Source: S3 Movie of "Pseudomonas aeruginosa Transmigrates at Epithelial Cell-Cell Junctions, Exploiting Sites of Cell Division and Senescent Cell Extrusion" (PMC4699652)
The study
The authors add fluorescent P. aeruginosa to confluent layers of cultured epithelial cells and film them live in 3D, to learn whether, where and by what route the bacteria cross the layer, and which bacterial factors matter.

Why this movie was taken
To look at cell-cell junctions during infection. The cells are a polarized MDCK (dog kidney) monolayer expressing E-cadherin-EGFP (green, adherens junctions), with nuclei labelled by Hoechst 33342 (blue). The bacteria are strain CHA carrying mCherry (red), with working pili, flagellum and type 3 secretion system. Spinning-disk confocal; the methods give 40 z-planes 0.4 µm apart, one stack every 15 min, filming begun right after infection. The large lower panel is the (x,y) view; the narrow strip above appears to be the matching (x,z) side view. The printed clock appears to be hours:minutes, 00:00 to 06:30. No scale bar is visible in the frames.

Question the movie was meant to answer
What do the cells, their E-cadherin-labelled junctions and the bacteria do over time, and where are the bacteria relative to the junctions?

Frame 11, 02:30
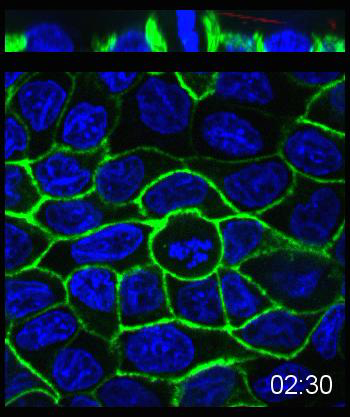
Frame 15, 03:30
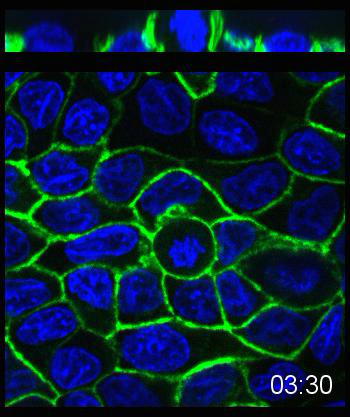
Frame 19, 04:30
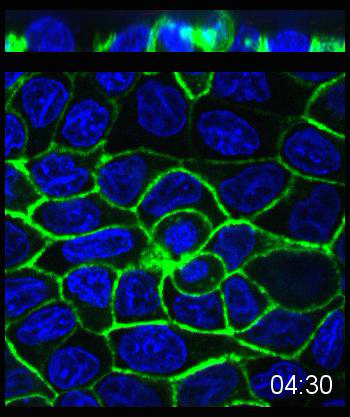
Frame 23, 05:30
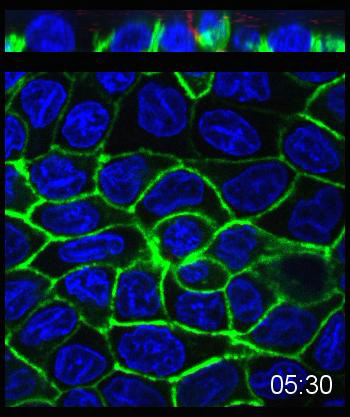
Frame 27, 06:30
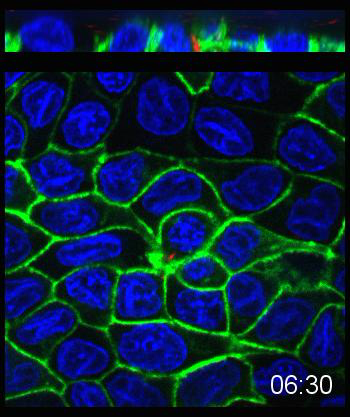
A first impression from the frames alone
Entry occurs at a many-cell meeting point at one end of the daughters' contact, not along the contact's length. The frames show up to five cells converging on the clustered E-cadherin after division: both daughters and three neighbours. The 05:15 break, the main mCherry spot (06:00-06:30) and the faint second speck all lie at or beside this corner, while the rest of the daughters' contact stays dense. Tricellular corners are known to need specialised sealing proteins. I infer that the vulnerable structure may be a temporary higher-order vertex left by division, rather than the new daughter contact in general. This is one event, and how many cells truly meet at the apical surface is not resolved.

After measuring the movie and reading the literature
Bacteria enter near a corner after cell division
In the single division-site entry that could be examined, bacteria appeared inside the cell layer about 3 µm from a crowded corner where two new daughter cells meet three neighbours, but the visible junction gap lay on the daughters' own contact beside that corner, so it is untested whether the corner itself is the weak point.

The tests that would decide this claim could not be run: there is no full z-stack, no tight-junction or tricellulin marker, and only one labelled division entry, in one movie. What can be said concerns that single event.

When a kidney epithelial cell divides, its daughters must build a new contact and join its ends to the surrounding cells. The source paper shows that P. aeruginosa can slip through at such sites. The first reader proposed something more specific: entry at a many-cell corner at one end of the new contact.

The location is broadly right. Both daughters and three neighbours surround a dense E-cadherin cluster. From 06:00 to 06:30 a clear red spot lies 13-15 pixels, roughly 3 µm, from it. A faint speck appears on the other side in the last frame only.

The finer claim does not hold as stated. At 05:15 the E-cadherin gap is on the daughters' own contact, about 1 µm from the corner and 2 µm wide, while the corner stays bright. The gap partly fills, and later thin points lie further along the contact. In this plane the spot sits on neither the corner nor the contact: its centre is about 1.8 µm from strong E-cadherin, inside the upper daughter's outline. The corner looks like several neighbouring three-cell corners, not a resolved five-way junction.

The side strip matches a (y,z) projection of a slab about 20 pixels thick, not an (x,z) section. Red lies deeper with time, except that none is seen at 05:45, between the upper nucleus and the new contact. This supports descent beside the contact, but the slab contains both corner and contact, and different bacteria may contribute.

I favour passage through an incompletely sealed end of the new contact, as the authors say; that the gap was the passage is inferred. A special vertex, or indentation of the upper daughter, remains possible. One event this near an end would arise by chance about 40-50% of the time.

Four other movies do not decide it. S4 shows bacteria where several cells meet, but beneath an extruding cell; S1, S5 and S6 lack suitable junction labelling.

Fig 2G already shows this gap and bacterium, described as between two daughters. The nearest other result is that P. aeruginosa aggregates on MDCK junctions of four or more cells. Listeria uses such junctions left by extrusion, and group A Streptococcus uses tricellular junctions. Only passage at a post-division vertex would be new, and it is untested here.

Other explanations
1. The post-mitotic higher-order vertex is itself the weak structure (~18%). For: five cells around the corner; the faint second speck on the lower junction; published preference of P. aeruginosa for junctions of four or more cells. Against: E-cadherin is densest at the cluster, the gap is on the contact beside it, the spot is off the vertex, and n = 1.
2. Uptake into, or indentation of, the upper daughter's cell body (~15%). For: red inside that cell's outline in 3 of 3 frames with an (x,y) spot. Against: the outline is one slice through tilted cells, the slab shows red bordering the contact's green, and the authors report no internalization.
3. Position at an end is chance (not exclusive of the others). The contact is ~60-70 px long and the spot ~15 px from one end; a random site would fall that close to either end about 40-50% of the time (inference from a check lengths). No enrichment can be claimed.
4. Artefact: rejected for the main spot (three consecutive frames, matching red in the strip); not excluded for the f27 speck.

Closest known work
NEAREST: PMC5158079 (opened): P. aeruginosa on MDCK aggregates preferentially at multicellular junctions of four or more cells, quantified by junction type (r = 0.95). Same species and cell line, but another strain, apical adhesion tied to extruded dead cells, and no transmigration seen. Left as new: only the possibility that a vertex left by division, not extrusion, is a passage point; untested here.
PMC4699652 (source, opened): same event, two-daughter description.
PMC2869327 (opened): Listeria invades at multicellular junctions left by extrusion that expose E-cadherin; different bacterium and origin of vertex.
PMC4731814 (opened): group A Streptococcus localises to tricellular tight junctions via plasminogen and tricellulin and crosses there; no division in the passages read.
PMC5770805 (opened): review by the source group; repeats division and extrusion; the search for 'tricellular' and 'multicellular' returned no passage.
PMC11294460 (abstract only): migrating cells prefer multicellular vertices.

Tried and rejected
Tests the vertex claim needs and that could not be run: a full z-stack at the corner (only one (x,y) plane and a slab projection exist); a tight-junction or tricellulin marker; entry counts at vertices versus two-cell contacts, and at equally complex vertices without division (only one labelled event). Measurements that went against the vertex reading: gap position, spot position, shifting thin points, end-proximity expected by chance.
First fitted the side strip as a horizontal or oblique (x,z) line: poor, unstable fits. A free-angle search gave a vertical line, refined to a (y,z) slab. Looked for repeats in S1, S4, S5 and S6: no second labelled division entry. Searches found no paper on bacterial entry at post-mitotic vertices; the Xenopus cytokinesis work I recalled was not retrieved, so it is not used.

